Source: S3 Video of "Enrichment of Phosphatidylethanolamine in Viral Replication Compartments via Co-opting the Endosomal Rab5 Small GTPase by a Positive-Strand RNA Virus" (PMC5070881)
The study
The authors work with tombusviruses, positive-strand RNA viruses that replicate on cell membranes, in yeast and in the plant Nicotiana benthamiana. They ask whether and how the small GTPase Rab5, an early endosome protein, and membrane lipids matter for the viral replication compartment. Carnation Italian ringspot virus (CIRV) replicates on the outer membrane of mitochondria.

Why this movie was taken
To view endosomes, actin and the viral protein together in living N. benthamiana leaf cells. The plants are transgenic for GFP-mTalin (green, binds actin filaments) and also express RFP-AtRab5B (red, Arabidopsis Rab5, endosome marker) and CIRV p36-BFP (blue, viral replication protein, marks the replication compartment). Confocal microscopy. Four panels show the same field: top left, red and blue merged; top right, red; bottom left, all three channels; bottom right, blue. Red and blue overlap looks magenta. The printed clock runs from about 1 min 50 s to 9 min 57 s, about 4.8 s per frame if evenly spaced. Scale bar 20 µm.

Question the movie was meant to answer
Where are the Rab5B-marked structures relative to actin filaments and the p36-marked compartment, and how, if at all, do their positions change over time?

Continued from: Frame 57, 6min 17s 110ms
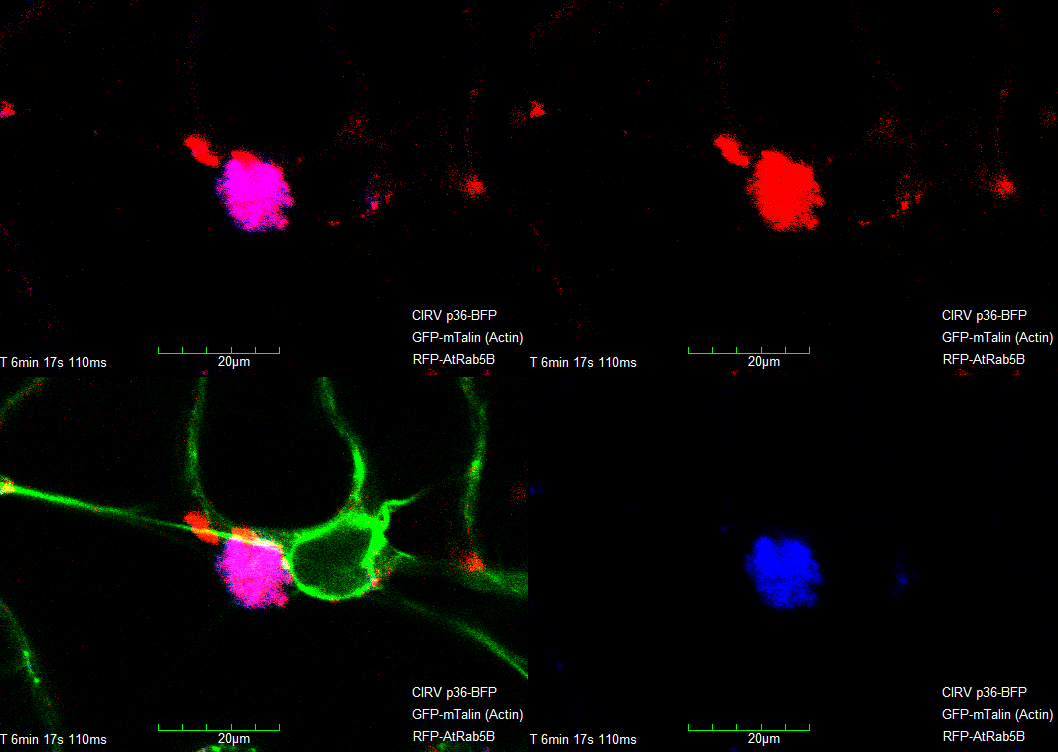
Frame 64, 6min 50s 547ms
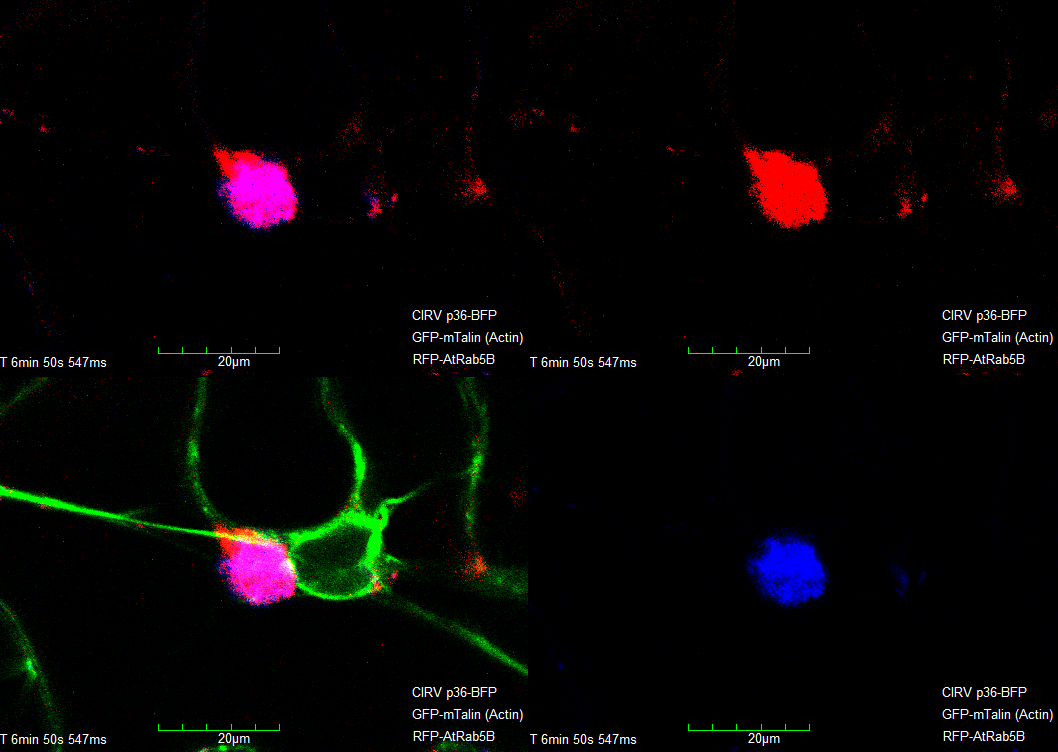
The cell has brought the large Rab5B-channel body up against the replication compartment and is holding it there. The body closes the last 2 µm within about 5 s, then over the next 30 s loses its separate outline and becomes a tapered lobe lying along the flank of the p36 mass and joined to the Rab5B cap, beside the actin junction. Fast arrival followed by slow settling suggests active transport, then tethering and spreading. This is the clearest delivery so far. Retention and reshaping make clustered endosomes somewhat likelier than a plastid, without excluding one. The bulk of the lobe still lacks obvious p36, and its visible area shrinks by about a quarter while the p36 mass does not grow, so docking is supported, but membrane fusion or mixing with the p36 region is not.

The p36 mass rounds up and shifts only about 1 µm, through compaction or focus change. Behind it, small Rab5B puncta, some with faint p36, come and go along the long cable, so traffic continues. Across the nucleus, a second Rab5B punctum with faint p36 appears beside the small cluster and stays about 15 s, suggesting that membranes also pause there.

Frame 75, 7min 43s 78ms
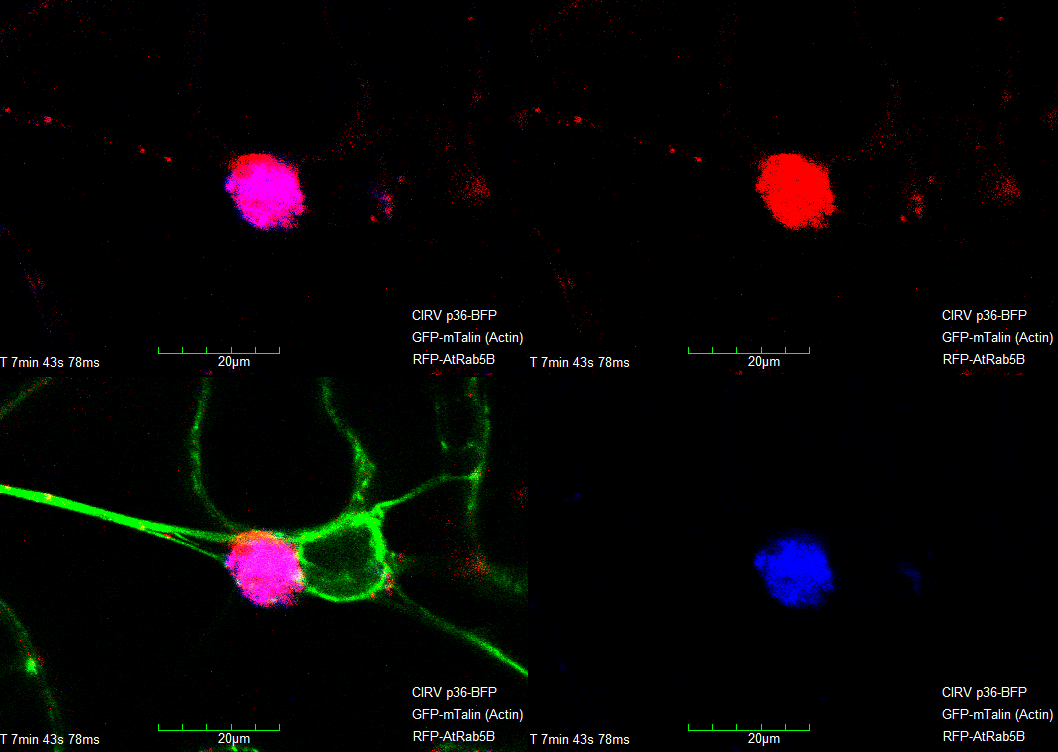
The cell holds the docked Rab5B membrane at the rim of the replication compartment while less and less of it remains visible. Over about 50 s the tapered lobe loses its tip and flattens into a rounded cap, and the area of Rab5B outside the p36 mass falls by about 40%. The p36 mass does not grow meanwhile. The membrane may have spread over the compartment, moved off or left the focal plane, so retention is only partly supported and mixing or fusion remains unproven.

Near 6:55 a small membrane with Rab5B and faint p36 lies about 4 µm from the lobe on the long cable and is gone 5 s later, a possible capture that the frames do not show. In the last 20 s the cable broadens and splits near the compartment into finer threads, one reaching its side, through unbundling or a focus shift. Rab5B puncta now dot this cable; the nearest two, without obvious p36, have just stepped outward by 1–2 µm to about 10 and 14 µm away, while one about 30 µm out carries p36.

Across the nucleus, the actin stub again spans to the neighbouring cable, so the earlier loss was reversible, through regrowth or return to focus. The p36 mass shifts about 1 µm in step with the nucleus.

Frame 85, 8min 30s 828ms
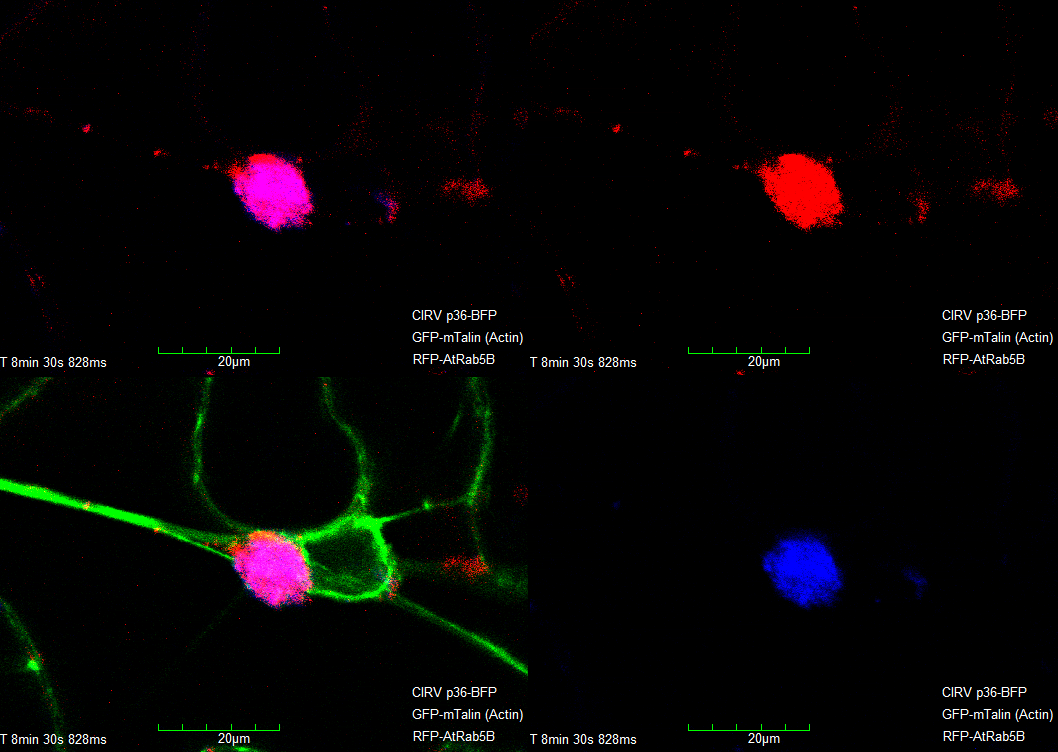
The cell appears to be adding small Rab5B membranes to the replication compartment where the long actin cable meets it. Between about 7 min 57 s and 8 min 07 s, the near puncta change position or drop out, and a Rab5B shoulder forms on the cable side of the cap. It persists for over 20 s, with tiny bodies trailing about 5 µm along the actin. Capture of myosin-carried endosomes would explain this, but so could cap membrane being drawn outward. The shoulder lacks obvious p36, so fusion remains unshown.

Farther out, the punctum carrying p36 and Rab5B waits about 30 s near its earlier place, then runs about 7 µm inward in 10 s, pauses, and slips back about 2 µm, ending some 25 µm from the compartment. Inward supply is therefore intermittent and reversible. The frayed actin threads gather into a narrower fork while the p36 mass shifts only about 1 µm.

Across the nucleus, the actin link breaks, then reaches the neighbouring cable about 3 µm lower within 10 s, favouring filament rearrangement over focus alone. Beyond it, the Rab5B cluster stretches to about 8 µm toward the nucleus, perhaps pulled along a faint strand.

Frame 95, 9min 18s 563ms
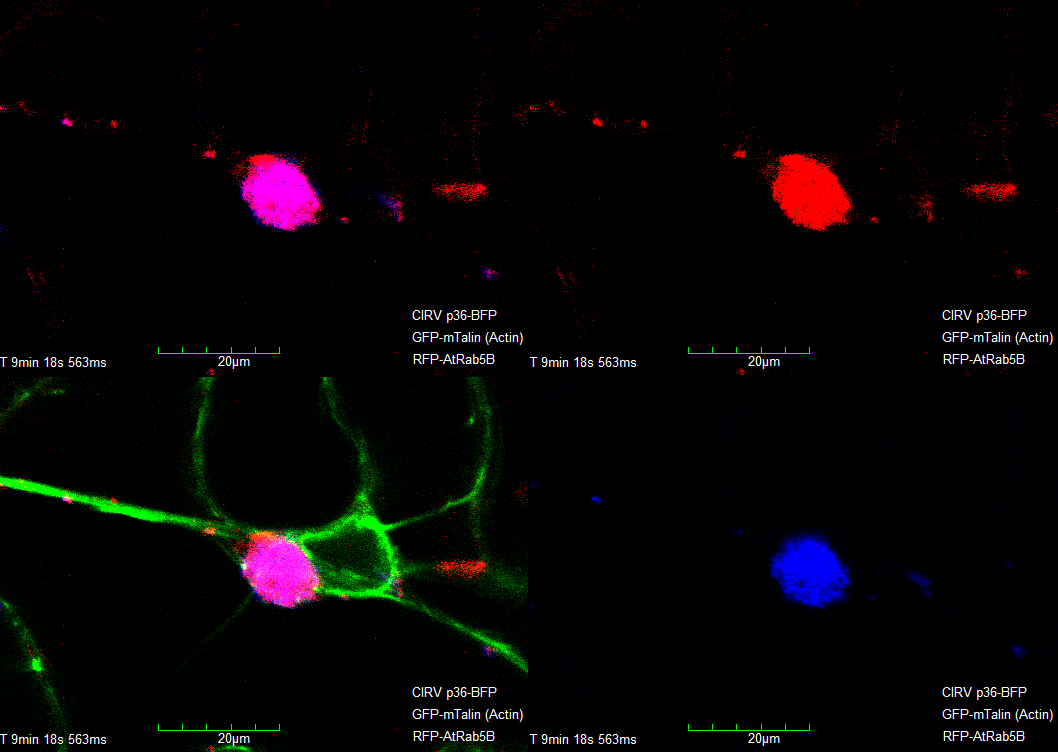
The cell moves several small membranes inward at once, in the clearest multi-step approach so far. On the long actin cable, a membrane carrying Rab5B and p36 enters the view near 8:50 and appears to cover about 22 µm in 14 s, then slows to roughly 0.7 µm/s and now sits about 5 µm from the compartment, a small p36 spot still beside its Rab5B. Behind it, a membrane with strong p36 and Rab5B advances about 10 µm in 14 s, still nearly 30 µm out. On the strand below the nucleus, another carrying both markers moves inward by about 8 µm. Their actin-aligned, uneven progress fits myosin transport, and shows that more than one track carries p36-bearing membranes toward the compartment.

No arrival is seen yet. The Rab5B shoulder, which earlier looked like added membrane, shrinks within about 25 s, so lasting delivery there is less certain: it may have merged, left or lost focus. The p36 mass shifts only about 1 µm, keeping pace with the nucleus, while the distant Rab5B cluster stays drawn out as a bar about 9 µm long.

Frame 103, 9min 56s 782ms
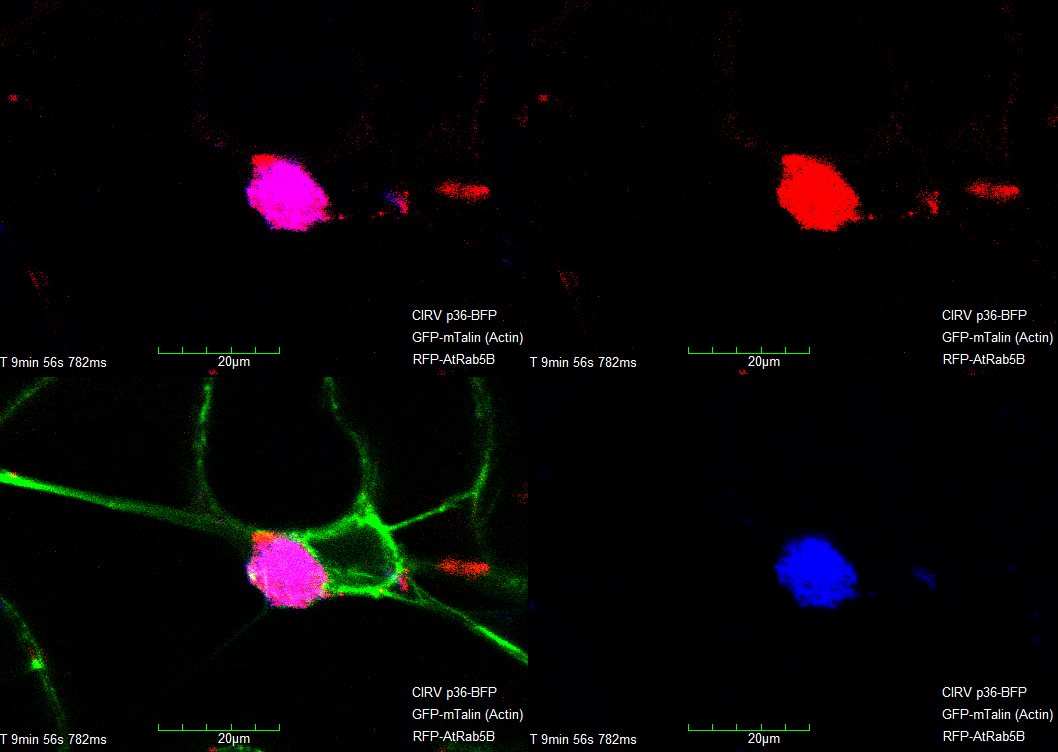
The cell carries more small membranes up to the replication compartment, and one may have joined it. The leading membrane, with Rab5B and a small p36 spot, stretches and advances about 2 µm in 5 s, then by 9:33 is no longer separate as a grainy Rab5B shoulder forms at the cap. Followed back along the cable, it is the best small-membrane approach in the movie. Capture is plausible, but the shoulder disappears within about 20 s, leaving a small pointed cap without obvious p36, so stable fusion is not shown.

Behind it, puncta run inward along the long actin cable, the brightest with strong p36. They slow about 8 µm from the cap; the p36-rich one then slips back about 5 µm, and all vanish within the next 10 s as this cable end blurs, probably through focus change. Another with p36 pauses about 20 s at the base of the strand above. On the lower strand, the membrane with both markers moves in almost 4 µm more, then loses its Rab5B and most of its p36, through dispersal or loss of focus, without being seen to arrive.

Rab5B puncta now line the nucleus's lower actin edge, between compartment and small cluster, direction unresolved. The p36–Rab5B compartment shifts about 1 µm, again in step with the nucleus, so it is held beside the nucleus rather than fixed in place.

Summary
The infected leaf cell holds a large membrane mass carrying p36 and Rab5B against what is probably its nucleus, while smaller Rab5B membranes travel on actin. The mass already exists at 1:50. From 2:18, puncta move both ways along cables, pausing and sometimes reversing, at up to about 1–3 µm/s, within the range of myosin-driven traffic in this plant (PMC4591342). Two small membranes carrying Rab5B and p36 are followed to the compartment's cap, at about 4:08 and, after a run of some 35 µm, at about 9:33. A large Rab5B-channel body approaches at about 6:08–6:17 and touches the cap soon after; its lobe then shrinks and flattens by 7:43. Shoulders that form near 8:00 and 9:33 later shrink.

Actin links around the nucleus break and re-form, partly confounded by focus. The mass drifts about 6 µm outward by 5:39 and nearly returns by 9:57, while the nucleus moves about 4 µm the same way and back. The mass is therefore tethered near the nucleus but not fixed in the cell.

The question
The movie answers this partly. Location is fairly clear: Rab5B overlaps p36 throughout the main mass in all frames, forms a cap without obvious p36, and marks puncta along actin, several of which also carry p36. Actin borders the mass and meets it at the long cable. Saturation and optical resolution prevent placing both proteins on the same membrane.

Positions change: small Rab5B membranes move in both directions along actin, some reaching the compartment's edge, which itself shifts slowly with the nucleus. The docking at 6:17–6:51 and the approaches ending at 4:08 and 9:33 are the best delivery evidence, though 5 s gaps leave identities open and the large body could be a plastid. Fusion is not shown: docked Rab5B signal dwindles without the p36 mass growing. Actin dependence was not tested here.

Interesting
1. The Rab5B cap without obvious p36 persists on the long-cable side through repeated reshaping. After the large body docks, Rab5B outside the p36 mass rises about fourfold, then falls over the next three minutes to about its earlier size. The cap could be a docking zone where endosomes gather before mixing, or a place they leave again. Its presence is well supported, its role is a guess. Photoconverting labelled Rab5B in the cap, or correlative electron microscopy, would test whether its membrane enters the p36 region.

2. The compartment and nucleus drift out and back together, though the gap between their centres widens by roughly 3 µm by 5:39 and then closes. They could share an actin cage or be physically linked, or cytoplasmic flow may push both. Other landmarks in the field move only about 1–2 µm, without the out-and-back pattern, so stage drift is unlikely. Confidence is moderate, because focus also changes. Tracking both in 3D, with and without latrunculin B, would separate these.

3. Small bodies far from the mass carry both markers on actin (2:18, 5:39, 7:43, 8:50), and a p36 spot rides on the large body. Rab5B membranes may join p36 mitochondria before arrival, or fragments may leave the mass. Bleed-through is an unlikely cause, since bright Rab5B-only and p36-only bodies in the same field show almost no signal in the other channel. Confidence is moderate, limited by resolution. A mitochondrial marker and faster volumetric imaging would help.

